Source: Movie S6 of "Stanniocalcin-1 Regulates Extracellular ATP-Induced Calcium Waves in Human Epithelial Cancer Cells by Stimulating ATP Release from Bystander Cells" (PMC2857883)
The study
The authors grow confluent monolayers of A549 human lung cancer epithelial cells, load them with a calcium dye, scrape them with a pipette tip or add ATP, and test whether STC1, a secreted glycoprotein, has any influence on the calcium response.

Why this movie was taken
It tests STC1 by itself, added to A549 cells as the only treatment. The cells are loaded with Fluo-4 (green, brighter when intracellular calcium rises). Single panel, live widefield fluorescence at 37°C. Images were collected at 2 frames per second and playback is 10 times original speed; stated magnification 100×. There is no printed clock or scale bar. The STC1 dose for this movie is not stated (500 ng/mL was used in other experiments), nor is the moment of addition; many frames in the file are duplicates.

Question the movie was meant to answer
What, if anything, happens to calcium in A549 cells when STC1 is the only thing added?

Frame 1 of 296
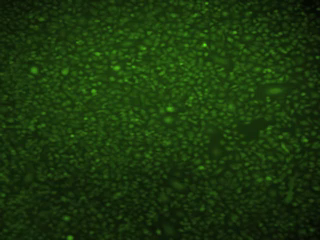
The A549 cells form a nearly confluent epithelial sheet at what looks like resting calcium: Fluo-4 is uniformly dim across hundreds of tightly packed cells, with no patch or front of brighter neighbours. Resting epithelial cells generally hold cytosolic calcium near 100 nM, because pumps move it out of the cell and into the endoplasmic reticulum. From other work, ATP acting on P2Y receptors drives phospholipase C to make IP3, which opens ER channels and raises calcium within seconds; scraped cells spill ATP and so spread the signal to their neighbours.

STC1 is a secreted glycoprotein without a firmly established receptor. Adding it alone asks whether it can trigger such release or entry itself, or whether it could only modify a response begun by ATP or injury.

A few rounded, brighter cells stand out, some blurred as if sitting above the sheet; they are probably dividing, loosely attached or dying cells with thicker bodies, more dye or raised calcium. A cell-free gap interrupts the layer on one side, but nothing around it suggests a wound response. Fluo-4 is not ratiometric and the illumination is uneven, so only each cell's change over time will report calcium. Whether STC1 is already present cannot be told from this frame.

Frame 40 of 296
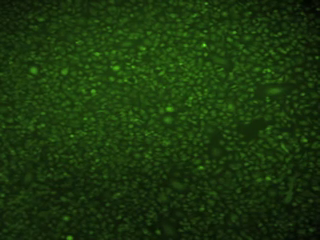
The A549 sheet as a whole stays at resting calcium: cells keep their Fluo-4 signal relative to their neighbours, with no patch rising together and no travelling front. Cells around the gap stay as quiet as the rest, supporting the earlier reading that it is not a fresh wound leaking ATP, and the rounded bright cells are not spiking.

In the last part of the interval, however, the sheet is disturbed from outside. All the cells shift together by less than a tenth of a cell width, while the side away from the gap brightens by a few per cent and the gap and its surroundings dim. Cells and the spaces between them change alike, so this is not calcium; the dish was probably nudged or something brought into the medium, as adding STC1 by hand could do, but the movie does not identify it.

One small cell far from the gap has also begun to brighten, by about 13%, while the cells touching it have not. Release through IP3 receptors in most cells would normally brighten Fluo-4 within seconds, and nothing that widespread is seen. If the disturbance was the addition, too little time has passed to judge STC1.

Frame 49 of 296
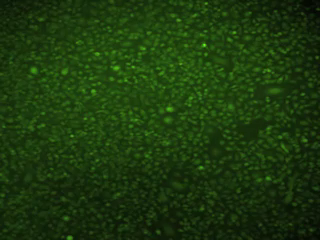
One A549 cell, small and far from the gap, is raising its calcium while the sheet around it stays at rest. Its Fluo-4 signal climbs from about 13% to about 40% above its starting level, and none of the cells touching it follows. The sharp rise in one cell body fits release from its own ER, probably with some entry from outside, rather than a signal arriving from a neighbour.

The rest of the sheet keeps its cell-to-cell pattern, and the cells bordering the gap and the rounded bright cells hold steady. The side away from the gap gains a further 5% or so and loses a little contrast, in cells and spaces alike, so it reports stray light and not calcium. The cells are still slightly displaced, so the outside disturbance is continuing; it could be STC1 being added, but this is a guess.

The file repeats each image about five times, so this interval holds only about two new images. It is too short to show whether other cells will respond.

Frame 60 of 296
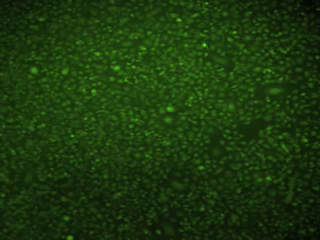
The lone A549 cell far from the gap goes on raising its calcium, its Fluo-4 signal now more than 60% above its starting level, while the cells touching it stay dim. A change of focus would alter its neighbours too, so this is very probably a real calcium transient, driven by ER release, entry or both. It is not being passed on through gap junctions or secreted ATP to any visible degree.

The rest of the sheet remains at resting calcium: no group of neighbours brightens together, and the cells bordering the gap and the rounded bright cells hold their signal. The small sideways displacement of the cells is now largely undone, although the extra haze on the side away from the gap persists.

The transient began while the dish was being disturbed, so a mechanical stimulus, a spontaneous event and an effect of STC1 are all possible; one cell among about a thousand cannot separate them. If the disturbance was the addition, a soluble agonist that mobilised calcium in most cells should start to recruit many of them about now, and it has not.

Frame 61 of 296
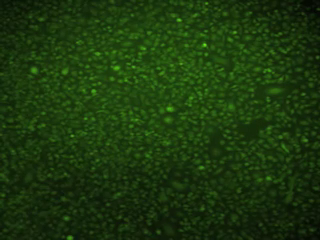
The A549 sheet as a whole remains at resting calcium, and the one active cell far from the gap stays bright, its Fluo-4 signal about 65% above its starting level with no ring of recruited neighbours. Its rise is therefore slowing near a peak, as release and entry come into balance with pumping.

The side away from the gap now loses about 5% of its brightness, while the side near the gap gains a little. Cells and the spaces between them change alike, so this is the stray light of the earlier disturbance clearing, not a fall in calcium. The sheet is also back almost exactly where it began.

Consecutive frames probably belong to a single update of the image, too short to judge even a fast IP3-driven release, so the interval adds almost nothing for or against an effect of STC1. If the disturbance was its addition, the test period begins around here.

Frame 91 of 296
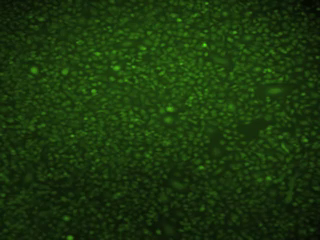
The lone active A549 cell passes its calcium peak and begins to recover. Its Fluo-4 signal holds near 65% above the starting level for part of the interval, then falls to a little over 50%, as pumps probably return calcium to the ER and out of the cell. The cells touching it never brighten, so the event stays within one cell.

The rest of the sheet stays at resting calcium over this longer stretch. No cluster rises together, and no raised plateau builds up across the sheet, as might be expected if calcium were entering most cells through plasma membrane channels. Cells bordering the gap, whose free edges should be readily reached by anything in the medium, are as quiet as those packed inside the sheet, and the rounded bright cells hold steady.

The interval holds about six new images, so it covers about 3 seconds if these were taken half a second apart, and at most 15. If STC1 went in during the earlier disturbance, it is causing no detectable release or entry in most cells on this timescale; if not, this is still baseline. Small, local calcium changes could escape detection in this widefield view.

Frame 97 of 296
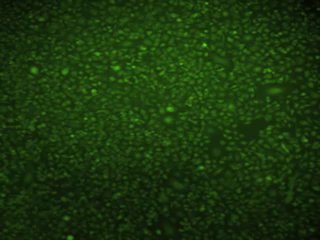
The A549 sheet is still at resting calcium, while the one active cell far from the gap goes on recovering. Its Fluo-4 signal drops from a little over 50% to a little over 40% above its starting level, and the cells touching it do not change. A decay that is slower than the rise fits pumps returning calcium to the ER and out of the cell after release has largely stopped, though continued weak entry could also prolong it.

The other cells keep the same Fluo-4 pattern relative to their neighbours. The very slight softening on the side away from the gap affects dim cells and the spaces between them alike, so it is more likely compression than falling calcium. The compact bright cells there hold their signal.

A lone transient is not evidence of a sheet-wide response to STC1. The interval holds only one or two new images and covers three seconds at most, so it only slightly extends the quiet record, and whether STC1 has reached the cells is still unknown.

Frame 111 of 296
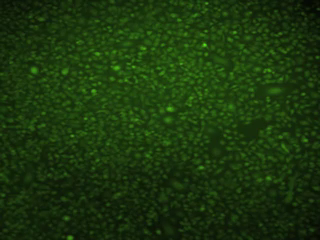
The lone A549 cell continues its recovery, now to about a third above its starting Fluo-4 level, so roughly half of its rise has been removed. It decays smoothly without a second peak, as expected when pumping gradually outpaces whatever release or entry remains, and the cells touching it stay dim.

The rest of the sheet remains at resting calcium. Other cells keep their Fluo-4 signal relative to their neighbours, with no clear rise in any of them, and the rounded bright cells and those bordering the gap are steady.

Because the active cell falls without firing again and no other cell starts, there is no sign of the calcium oscillations that low levels of IP3-generating agonists can produce in other epithelia. The interval spans about seven seconds at most, however, and slow oscillations could be missed. In most cells calcium leak and removal are probably still in balance; whether that balance is being held in the presence of STC1 remains unknown.

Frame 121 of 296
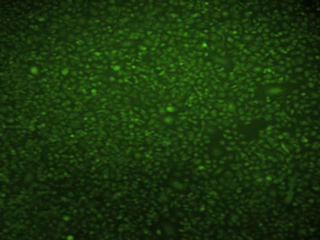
The A549 sheet is still at resting calcium, and its one active cell is nearing the end of its transient, with Fluo-4 down to about 20% above its starting level. Pumping is probably now clearing the last of the extra calcium. No other cell or group of neighbours clearly brightens, and the rounded bright cells and those bordering the gap hold their signal.

The whole sheet, including the rounded cells that probably sit loosely on it, stays exactly in place. Nothing like the earlier disturbance recurs here, so STC1 was probably not added during this stretch, although a gentle addition could leave no trace.

This interval covers at most five seconds. A prompt, sheet-wide release from the ER has not occurred since the disturbance, which is the most likely moment of addition so far. Without a marked time of addition, though, this silence cannot yet be credited to cells exposed to STC1.

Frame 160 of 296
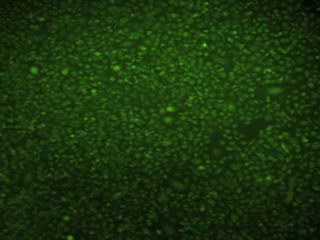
The lone A549 cell completes its calcium transient: its Fluo-4 signal returns almost to the starting level, so release or entry has ended and pumping has cleared the excess. A second cell, at the edge of the field and many cell widths from the first, begins a slow rise of its own, reaching about 15 to 20% above its start without its neighbours following. This is too gradual for a typical IP3 spike and may be slow calcium entry or a change in cell shape.

The rest of the sheet stays at resting calcium. The slight overall dimming affects cells, the spaces between them and the gap alike, so bleaching or illumination explains it better than falling calcium, and the rounded cells and those at the gap edge hold steady.

An ATP-like, sheet-wide release in this window of up to 20 seconds is therefore unlikely, but subtler effects stay open. Fluo-4 binds calcium with a Kd of roughly 350 nM, so near a typical resting level of 100 nM it is dim and would report a small fall poorly. Nor has any stimulus here yet shown that most of these cells can respond, so the silence means most when compared with the ATP and scrape experiments.

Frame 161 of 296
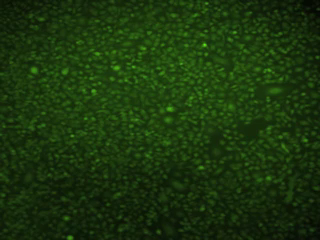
The A549 sheet did not visibly change and remains at resting calcium. Each cell keeps its Fluo-4 signal relative to its neighbours, including the rounded bright cells in mid-sheet and those lining the gap, and the faint shift in texture touches cells and cell-free gap alike, so it is more likely compression than calcium moving.

The two frames are probably half a second apart at most, or duplicates. In other epithelia a release through IP3 receptors takes about a second or more to build within a cell and longer to pass to its neighbours, so even a response just beginning might show only as a few slightly brighter cells, and none is seen. The interval therefore adds almost nothing for or against STC1; the preceding longer quiet stretch remains the more informative evidence, still limited by the unknown time of addition.

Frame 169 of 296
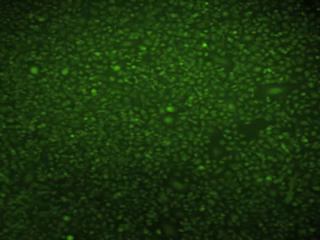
The A549 sheet did not visibly change and remains at resting calcium. Cells keep their Fluo-4 signal relative to their neighbours, including the rounded bright cells in mid-sheet and the small, very bright cell nearby, whose neighbours stay dim. The cell that had begun to brighten at the edge of the field gains at most a few per cent more. The slight loss of fine texture affects cells and the spaces between them alike, so it does not report calcium.

This interval covers four seconds at most and holds only one or two new images, so it helps only a little with the point left open at the last frame. A release through IP3 receptors just starting then might by now have brightened its cells and some neighbours, yet no such cluster has appeared. The steadily bright cells also do not seem to be passing a calcium signal on, which fits thickness, dye load or a stable, raised calcium level better than active spiking. Whether STC1 is already on the cells is still unknown.

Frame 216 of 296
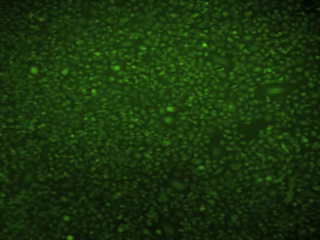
One A549 cell at the edge of the field slowly raises its Fluo-4 signal and then holds it about a third above its starting level, while the cells touching it stay dim. A slow climb to a plateau in a single cell fits a steady imbalance between calcium entry and removal better than a burst of ER release, but a cell rounding up would also brighten, so calcium is only the likelier guess. One or two other scattered cells may drift upward more weakly.

The rest of the sheet remains at resting calcium through the longest interval yet, up to about 23 seconds. Cells packed in the sheet, lining the gap or rounded in mid-sheet keep their signal relative to their neighbours, and no wave or cluster forms.

That makes a delayed response of the whole sheet less likely, if STC1 was added early. In other epithelia, calcium entry following store emptying can hold a plateau for long periods, but here a plateau appears in a lone cell, not in the population. Leak and removal therefore remain balanced in nearly all cells, and an effect of STC1 on a later ATP or scrape response is untested here.

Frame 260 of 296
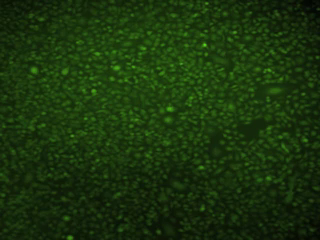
Another single A549 cell, far from the gap and many cell widths from the earlier ones, raises its calcium late in this interval. Its Fluo-4 signal climbs to about a third above its starting level within roughly the last 20 frames, and the cells touching it do not follow. This is faster than the slow climb seen before and is probably a release or entry event of its own. The cell that reached a plateau earlier still holds it.

The rest of the sheet remains at resting calcium for up to another 22 seconds, and the cells lining the gap keep their signal. The sheet is very slightly dimmer, in cells and cell-free areas together, so bleaching or illumination explains this better than falling calcium.

A549 cells are known to release ATP when fluid flow or swelling stresses their membranes, and that ATP can raise calcium through their own P2Y receptors. Such a loop should recruit neighbours, and it does not, nor does the sheet shift as it did earlier. Continued quiet in nearly all cells fits STC1 not mobilising calcium widely by itself; whether rare lone events become more common with STC1 cannot be told without an untreated sheet.

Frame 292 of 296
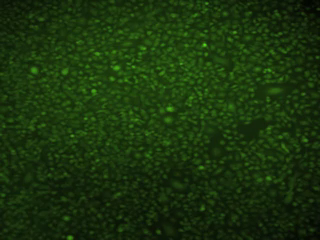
The A549 sheet ends the record largely as it began, at resting calcium, apart from a few lone cells. The cell that had just risen peaks at about 40 to 45% above its starting Fluo-4 level and has barely begun to fall by the end, and the earlier plateau cell is still almost a third above its own start. Neither has recruited a neighbour. Cells around the gap and the large, blurred cell near it keep their signal.

Across the movie, at most about 146 seconds and much less if each repeated image counts once, there is no sheet-wide release, travelling wave or sustained plateau across the population. If STC1 was added early, perhaps during the brief disturbance of the dish, the simplest reading is that by itself it does not engage the IP3 pathway or open enough calcium entry to detect in most cells. The rare single-cell events may be spontaneous, mechanical or due to STC1, and this movie cannot separate those.

This does not make STC1 inert: it could still change how much calcium cells release or take up once ATP or a scrape starts a response. Without the time of addition or a later ATP challenge to prove these cells responsive, the negative result stays provisional.

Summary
The A549 sheet keeps cytosolic calcium low, probably by balancing a slow leak against pumping into the ER and out of the cell. ATP, added or spilled by scraped cells, normally upsets this balance through P2Y receptors, IP3 and ER release, and Fluo-4 then brightens within seconds. The 296 frames span at most about 148 s at two images per second. Each image is repeated about five times, so they may hold only some 60 images, or about 30 s.

The sheet as a whole stays at rest: no wave, synchronous rise or population-wide plateau appears by frame 292. Cells lining the gap and the rounded bright cells stay within a few per cent of their starting level. Between about frames 29 and 61 the whole sheet shifts by less than a tenth of a cell width and back, with a passing haze on one side. In the same study's scrape movies a stronger haze comes as the pipette enters, so this may be STC1 being added, but the movie does not say.

A few single cells do change. One far from the gap starts to brighten at about frame 37, peaks about 65 to 80% above its start at frames 61 to 72, is half recovered by frame 111 and back to rest by about frame 160. A second climbs slowly from about frame 125 to a plateau a third above its start by frame 202. A third rises by about 40% between frames 241 and 274. None recruits its neighbours.

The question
STC1 alone produces no detectable widespread calcium response in A549 cells here. Of about 1,100 cells, one to four at a time are more than 15% above their start relative to their surroundings. In the scrape movie of the same cell line, no cell is that much brighter before the scrape and about 30% are some 17 s after it (frame 60), so a response of that kind would have been seen.

The movie answers the question partly. It argues against a strong, ATP-like release, provided STC1 was present early enough. The dose and time of addition are unknown, and no later ATP challenge proves that these cells could respond. Small falls in calcium, weak local signals and later effects could be missed. Whether STC1 modifies a response begun by ATP or scraping is not tested.

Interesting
First, the lone transient begins during the disturbance of the dish and never spreads. I am confident of the brightness change, and a focus change is unlikely because the neighbours stay dim; its cause is open. It could be mechanical, spontaneous or due to STC1, and its isolation could mean weak gap-junction coupling or too little released ATP. Count such transients after STC1 and after plain medium added the same way, with apyrase or a gap-junction blocker.

Second, the other two cells rise later, far from the first and from each other, with no disturbance at the time. The faster one is probably a calcium event; the slow one could also be a cell rounding up. A ratiometric dye would separate these, and an untreated sheet would show whether such events are simply the resting rate.

Third, the rounded cells stay bright throughout, so they are not obviously spiking. I am confident of the steadiness, but not its cause: thickness, dye load or raised calcium all fit. Fura-2 ratios, with viability and mitosis markers, would separate these.

